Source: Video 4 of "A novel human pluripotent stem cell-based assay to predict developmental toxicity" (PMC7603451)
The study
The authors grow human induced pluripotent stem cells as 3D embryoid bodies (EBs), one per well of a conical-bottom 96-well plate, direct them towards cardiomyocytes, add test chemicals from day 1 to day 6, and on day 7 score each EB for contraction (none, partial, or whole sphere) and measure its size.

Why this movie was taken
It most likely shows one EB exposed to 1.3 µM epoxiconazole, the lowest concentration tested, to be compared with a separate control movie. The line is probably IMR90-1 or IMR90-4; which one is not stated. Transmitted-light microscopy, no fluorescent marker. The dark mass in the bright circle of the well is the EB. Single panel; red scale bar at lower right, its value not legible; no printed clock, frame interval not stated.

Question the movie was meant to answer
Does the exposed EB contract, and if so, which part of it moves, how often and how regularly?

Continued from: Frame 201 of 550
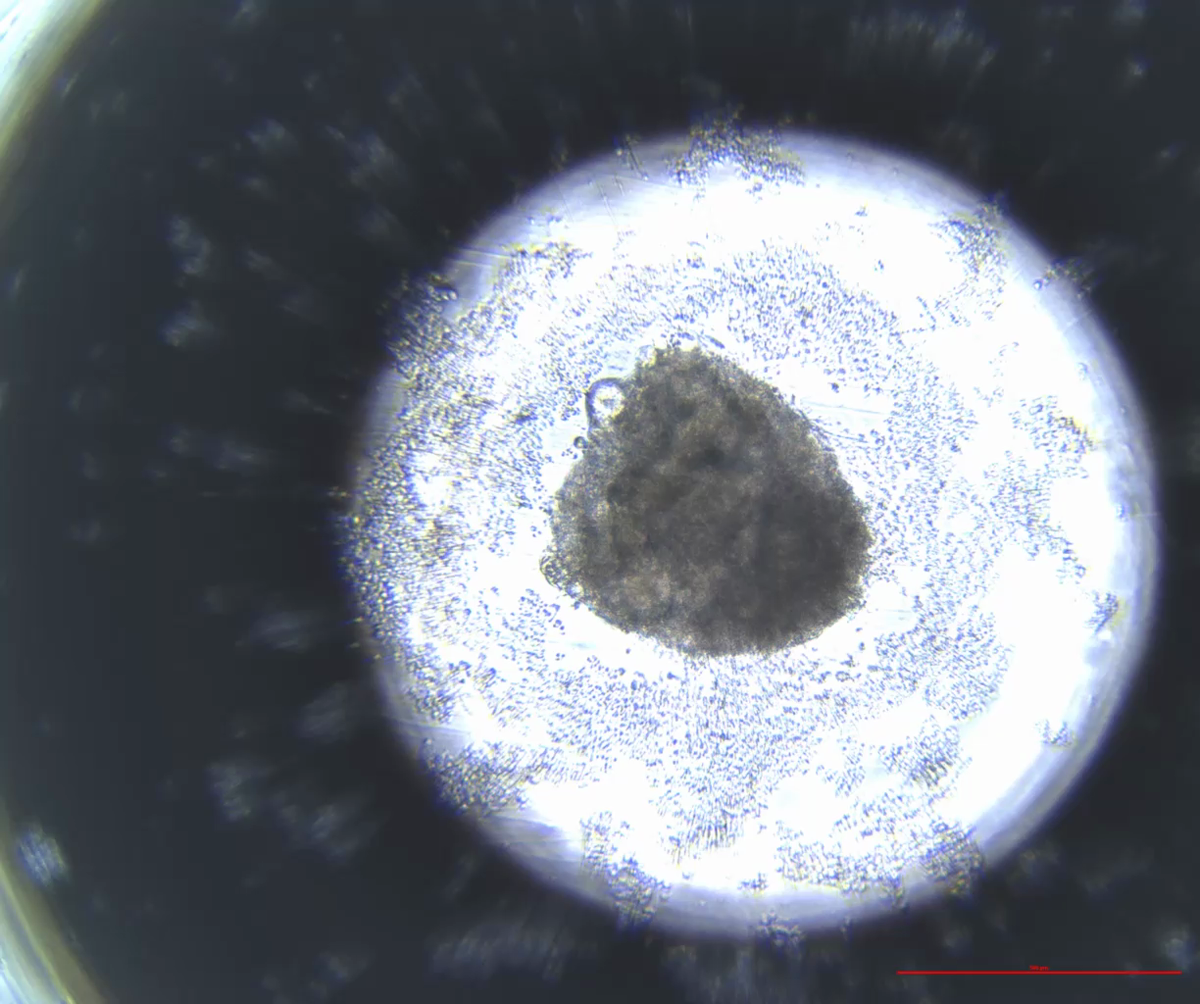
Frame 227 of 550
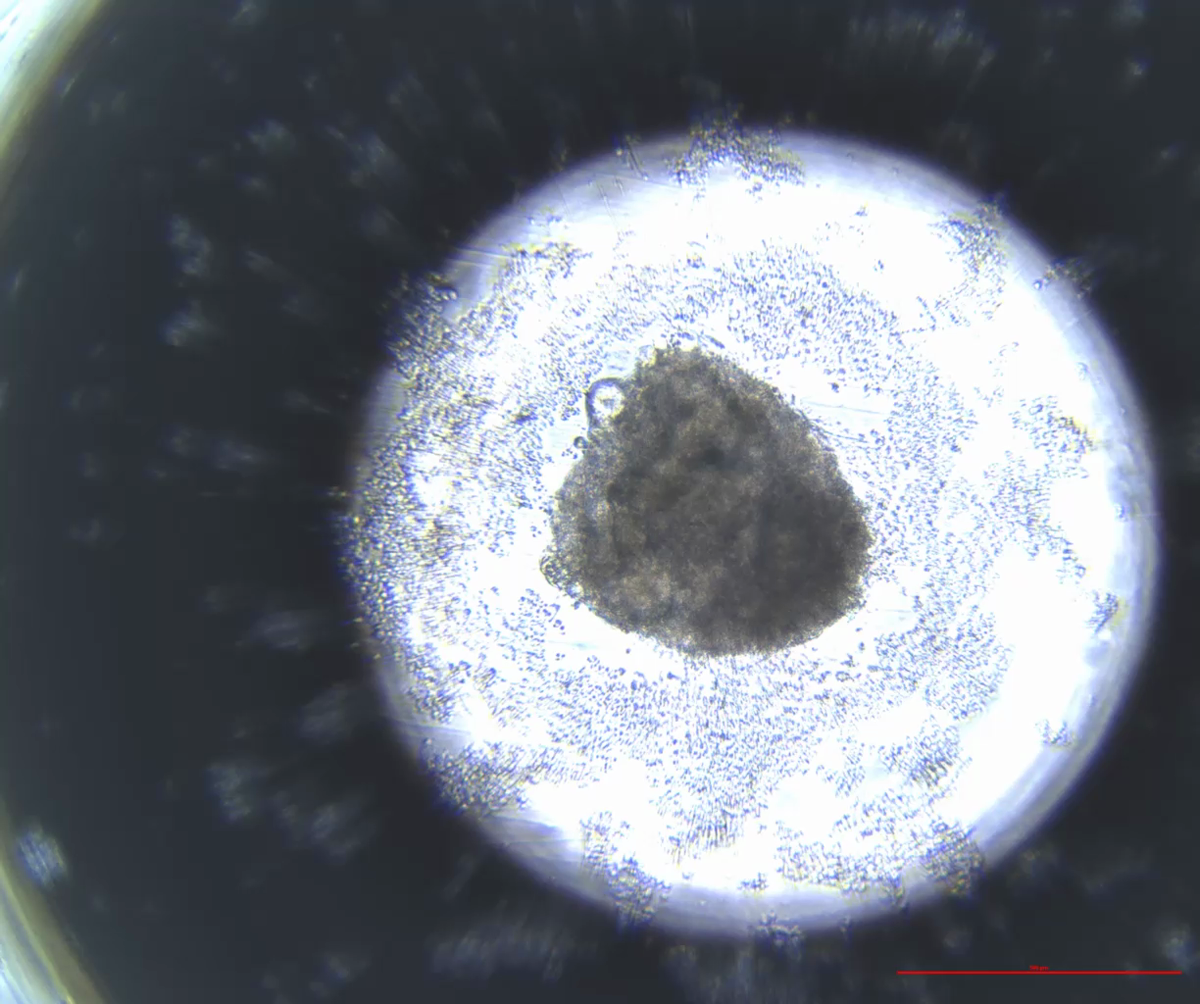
The EB stays at rest, with no visible beat. The vesicle, the marginal cell clump and the dark patches in the core hold their positions at every moment compared, and the faint changes in core texture come without any displacement of the margin.

The meaning of this silence depends on its real duration, which is unknown. If the movie plays at an ordinary 25 to 30 frames per second, about 8 to 9 seconds have passed. Early stem-cell-derived cardiomyocytes in other cultures often beat somewhere between every second and every few seconds, so a coupled, regularly paced EB would probably have fired several times by now. Slower or burst-like pacemaking could still leave a gap this long, and the contractile patch may be too small to strain the surface. The stillness therefore argues against regular, whole-sphere beating but does not show that cardiomyocytes are absent.

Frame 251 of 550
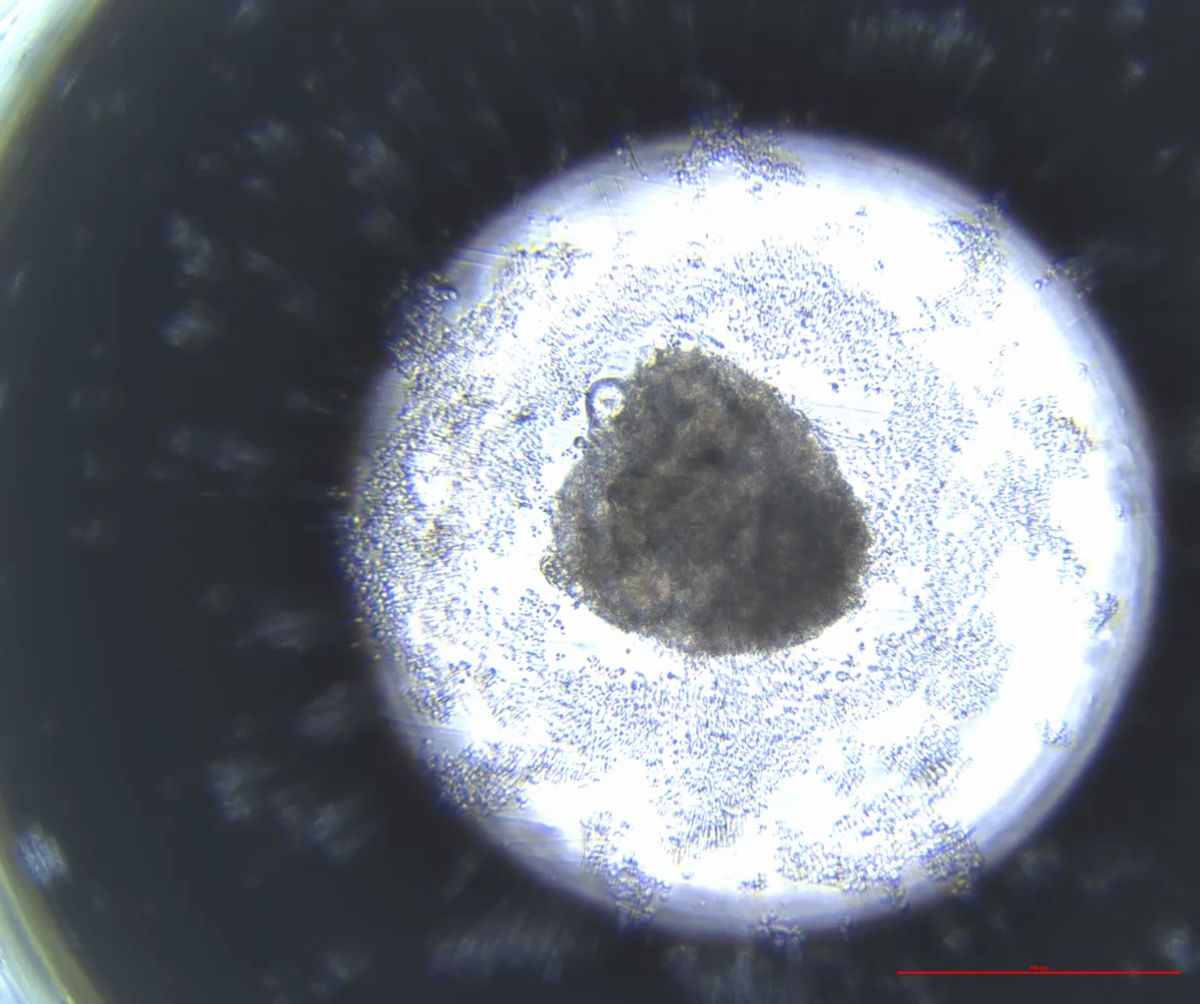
The EB stays mechanically at rest, with no visible beat. Its upper tip, the vesicle, the rounded cells on the pale margin and the dark patches in the core all keep their spacing, so no region shortens relative to its neighbours.

Almost half the movie has now passed in this state. Another explanation to keep open is developmental timing. Cells here could already be committed to the cardiac lineage but still have few aligned sarcomeres, immature calcium release or too little gap-junction coupling to move the tissue together. The protocol itself is fast enough, however: later work with this assay, in another cell line, accepts an experiment only if more than 90% of vehicle-treated EBs beat fully on day 7 [PMC10944425]. If that holds for this line and this movie was taken on day 7, an EB that is merely late is already lagging behind what most controls should do. Stillness alone cannot tell late from blocked or tie either to epoxiconazole.

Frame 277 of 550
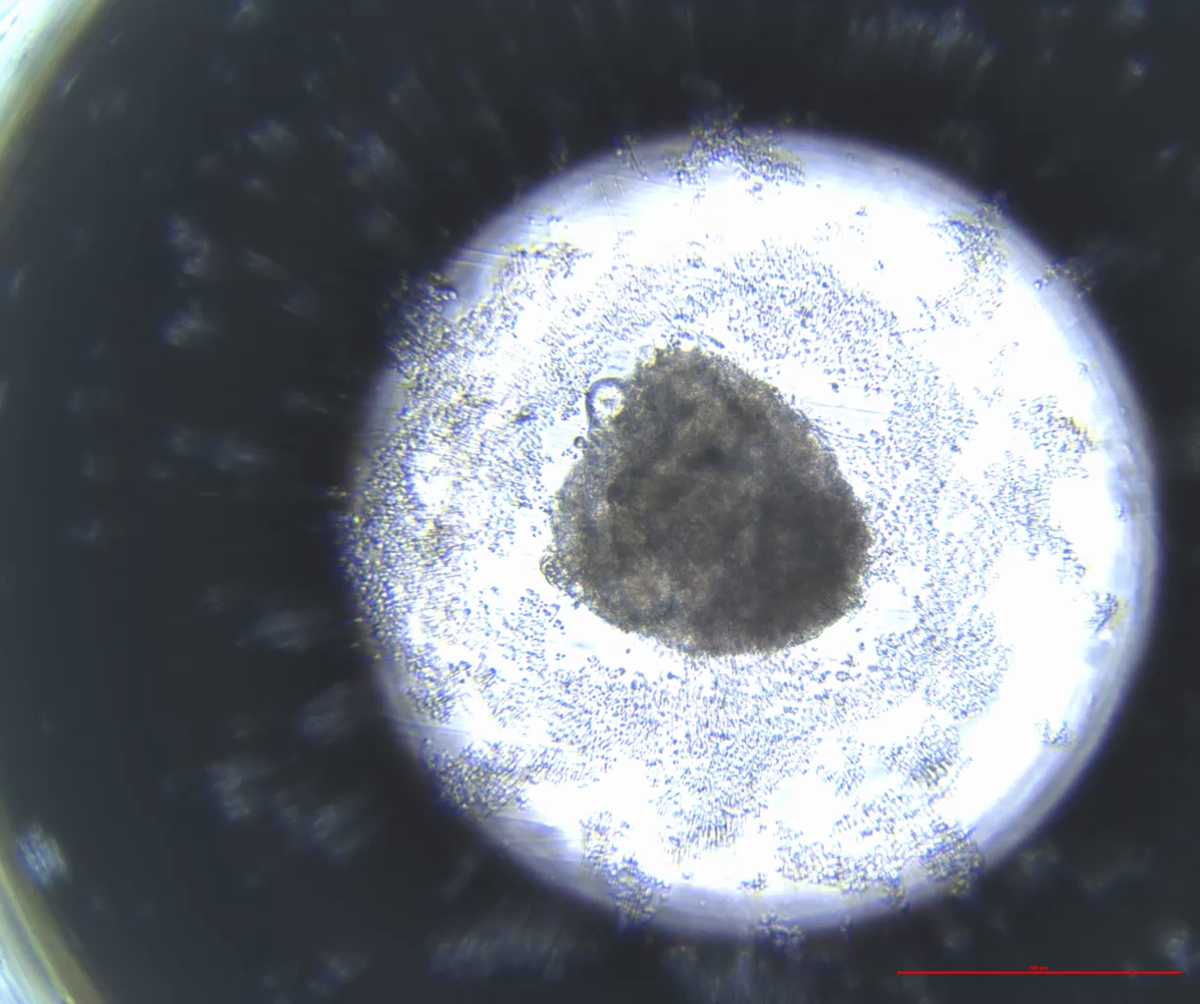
The EB did not visibly change: the vesicle, the rounded cells on the pale margin, the upper tip and the dark patches in the core keep their positions at every moment compared, so no part of the tissue shortens and recovers.

Half the movie has now passed without a detectable beat, which makes regular, whole-sphere contraction still less likely. One further possibility is direction. A cardiomyocyte patch on the upper or lower face could pull mainly along the line of view, giving little sideways displacement. A strong pull of that kind should still blur the core or margin briefly as tissue left the focal plane, and no such change is evident here, so only a weak one could be hidden this way. Rare beats, late maturation and failed cardiac differentiation remain unresolved.

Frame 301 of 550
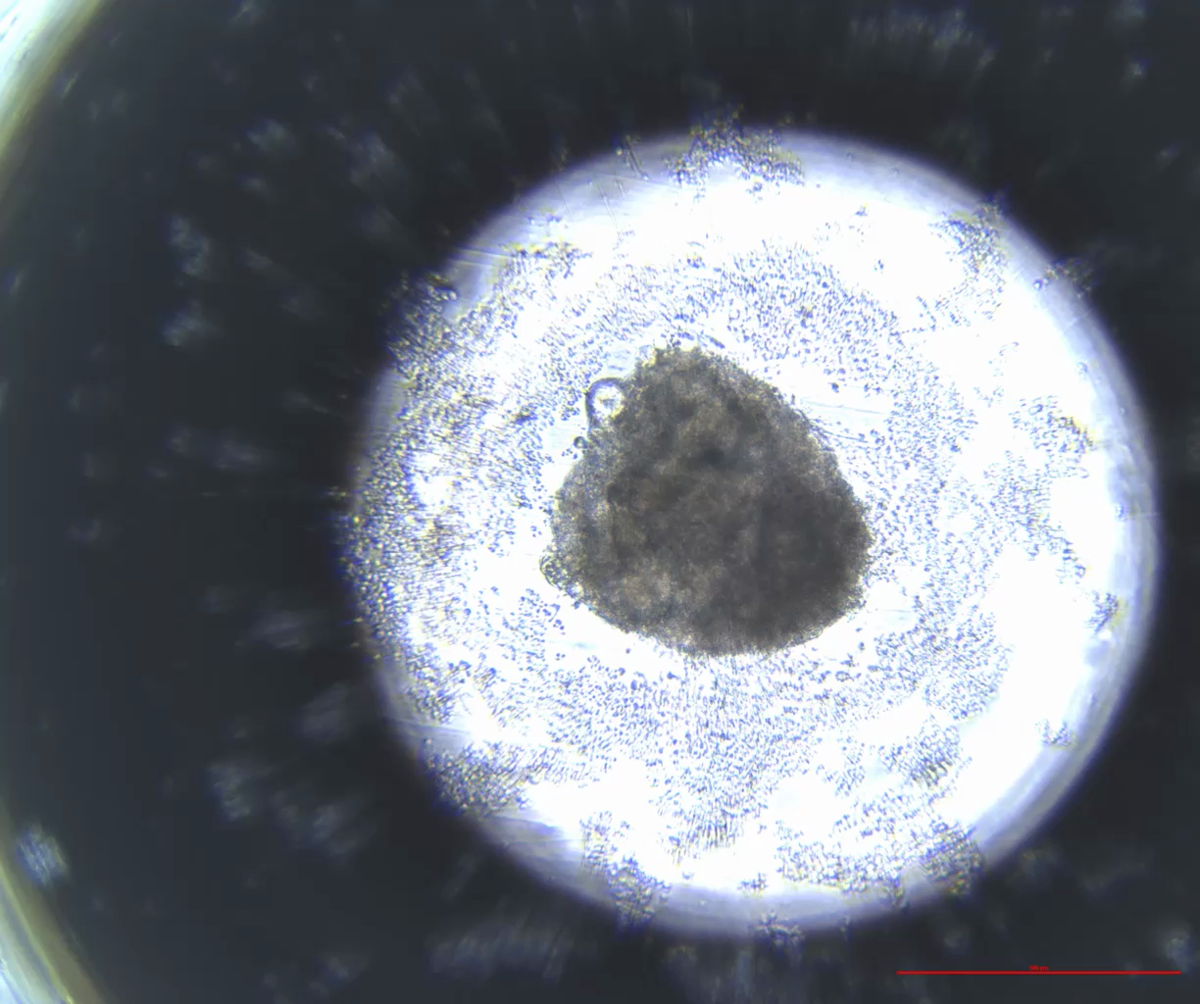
The EB did not visibly change: the vesicle, the small rounded cell beside its base, the upper tip and the dark patches in the core keep their positions, so no region shortens and recovers.

With more than half the movie gone, the EB would score as non-contracting on what has been seen so far. Recording conditions are one explanation not yet considered. Human stem-cell-derived cardiomyocytes slow as they cool, and in one study all groups stopped near 20 °C [PMC10098744]. Whether this plate was kept warm is not stated. Other EBs filmed for the same study, in similar wells, do beat, so recording conditions do not silence every EB; cooling of this particular plate remains possible. A control EB filmed in the same session is still needed before the silence can be linked to epoxiconazole.

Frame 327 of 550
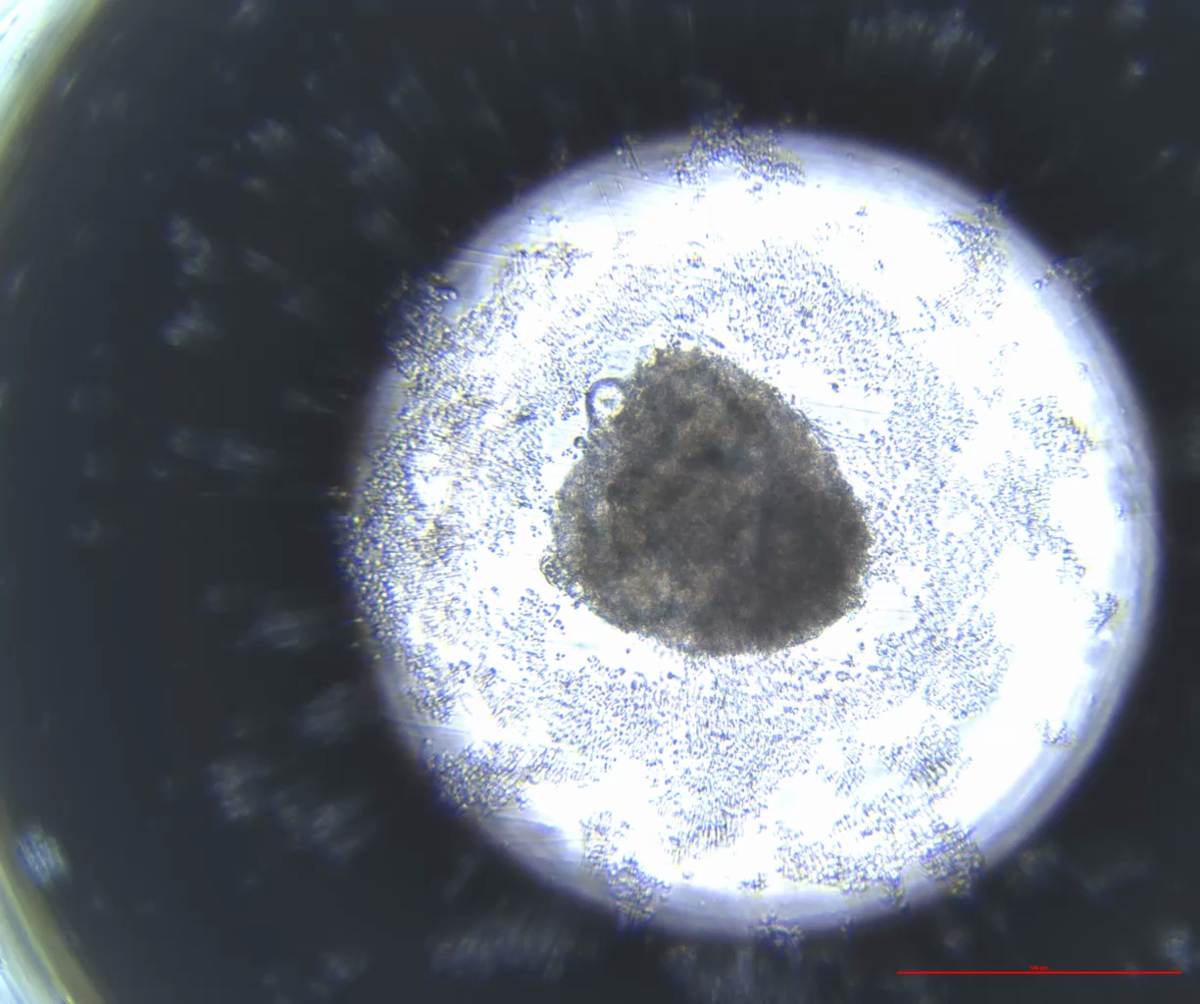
The EB did not visibly change: the vesicle, the small rounded cells below it, the upper tip and the dark patches in the core keep their positions, so no region shortens and recovers.

About three-fifths of the movie has now passed in silence, with the tissue still cohesive and its margin intact. Lost beating in an otherwise intact EB is what this assay would show if a chemical disturbed cardiac differentiation without killing the tissue, although an intact outline does not prove that the inner cells are healthy. At the lowest dose tested, however, one would expect the mildest effect, and later work with this assay in another cell line found no significant loss of beating with epoxiconazole at any concentration tested [PMC10944425]. Silence at this dose would therefore mean an unusually sensitive line or an EB that failed for another reason. Because the movie was matched by file order, it could also show a different condition from the one presumed.

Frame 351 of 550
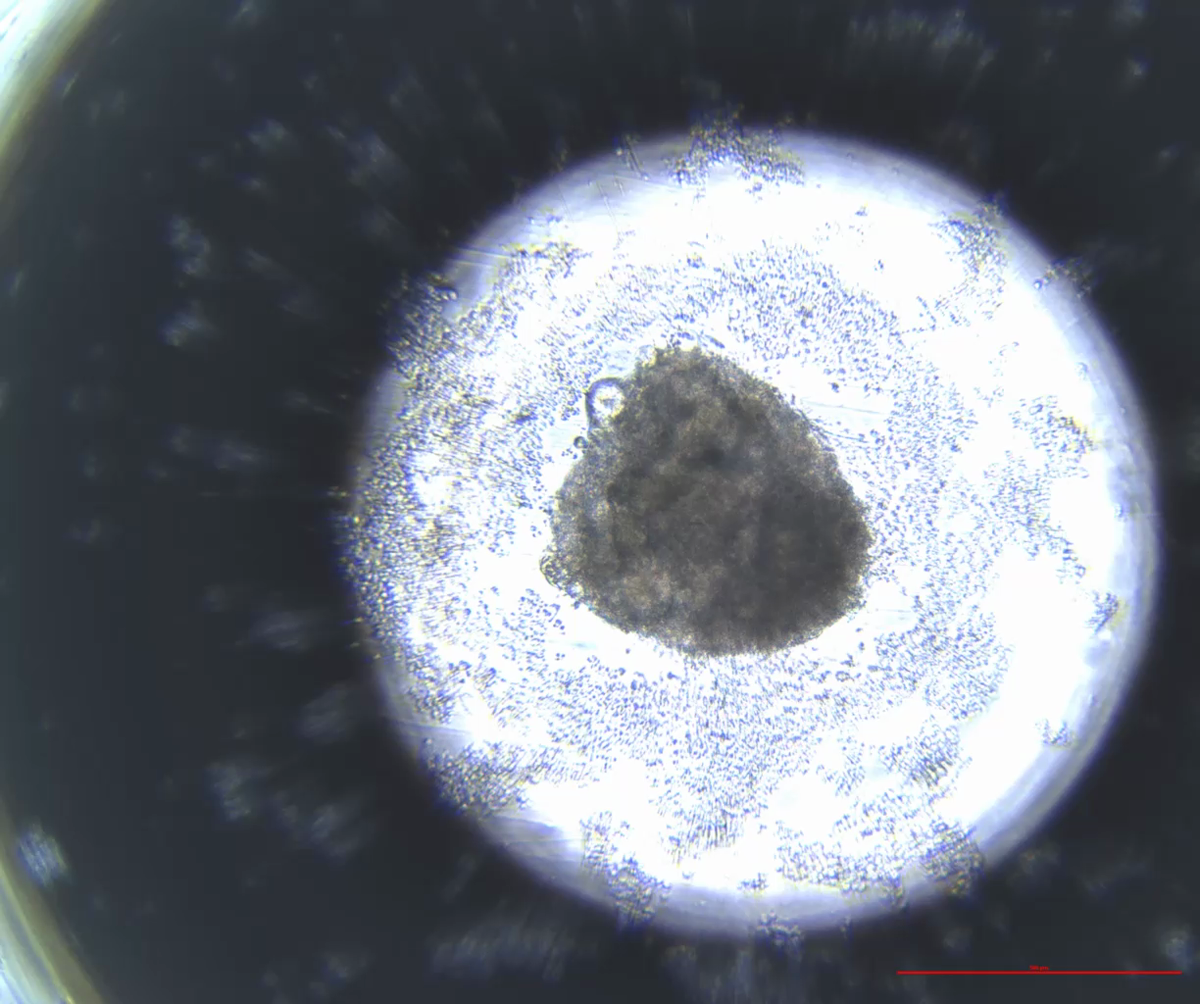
The EB did not visibly change: the vesicle, the rounded cells on the pale margin, the upper tip and the dark patches in the core keep their positions at every moment compared, so no region shortens and recovers.

With almost two-thirds of the movie gone, the evidence against a partial beat is uneven across the tissue. The thinner side beside the vesicle has many resolvable cells, so even a modest local twitch there should have shifted them relative to one another. The thick, dense lobe on the opposite side transmits too little light to follow its interior, and only its steady outline can be judged. A small cardiomyocyte patch, if present, is therefore more likely to be hidden in that lobe or deep in the core than near the pale margin. Whether any such patch exists cannot be told without a cardiac marker or a calcium signal.

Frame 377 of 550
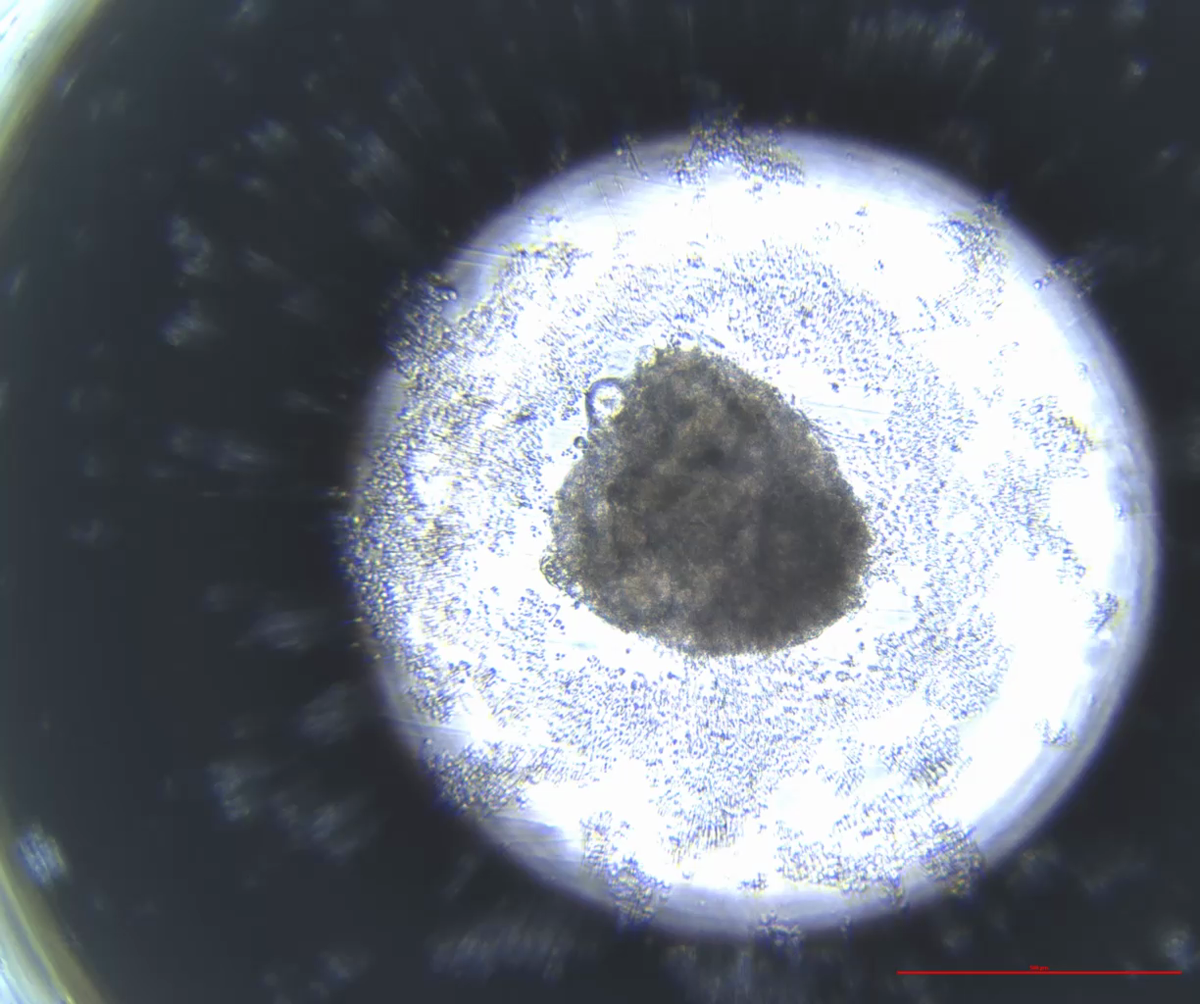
The EB did not visibly change: the vesicle, the small rounded cells at its base, the upper tip and the dark patches in the core keep their positions, so no region shortens and recovers.

About two-thirds of the movie has now passed without a visible beat. If this silence is related to the chemical, it could arise in two ways. Exposure during days 1 to 6 could have disturbed mesoderm or cardiac commitment, leaving too few cardiomyocytes. Alternatively, cardiomyocytes could have formed but have their ion channels or calcium handling suppressed by compound still present; some other azoles are known to block cardiac potassium channels. In a later description of this assay the compound is renewed with the medium on day 6, a day before scoring [PMC10944425]. If the same was done here, the cells may still be in contact with it, so a direct effect on beating cannot be set aside in favour of a developmental one. Unmoving tissue looks the same in both cases, and in an EB that is silent for unrelated reasons.

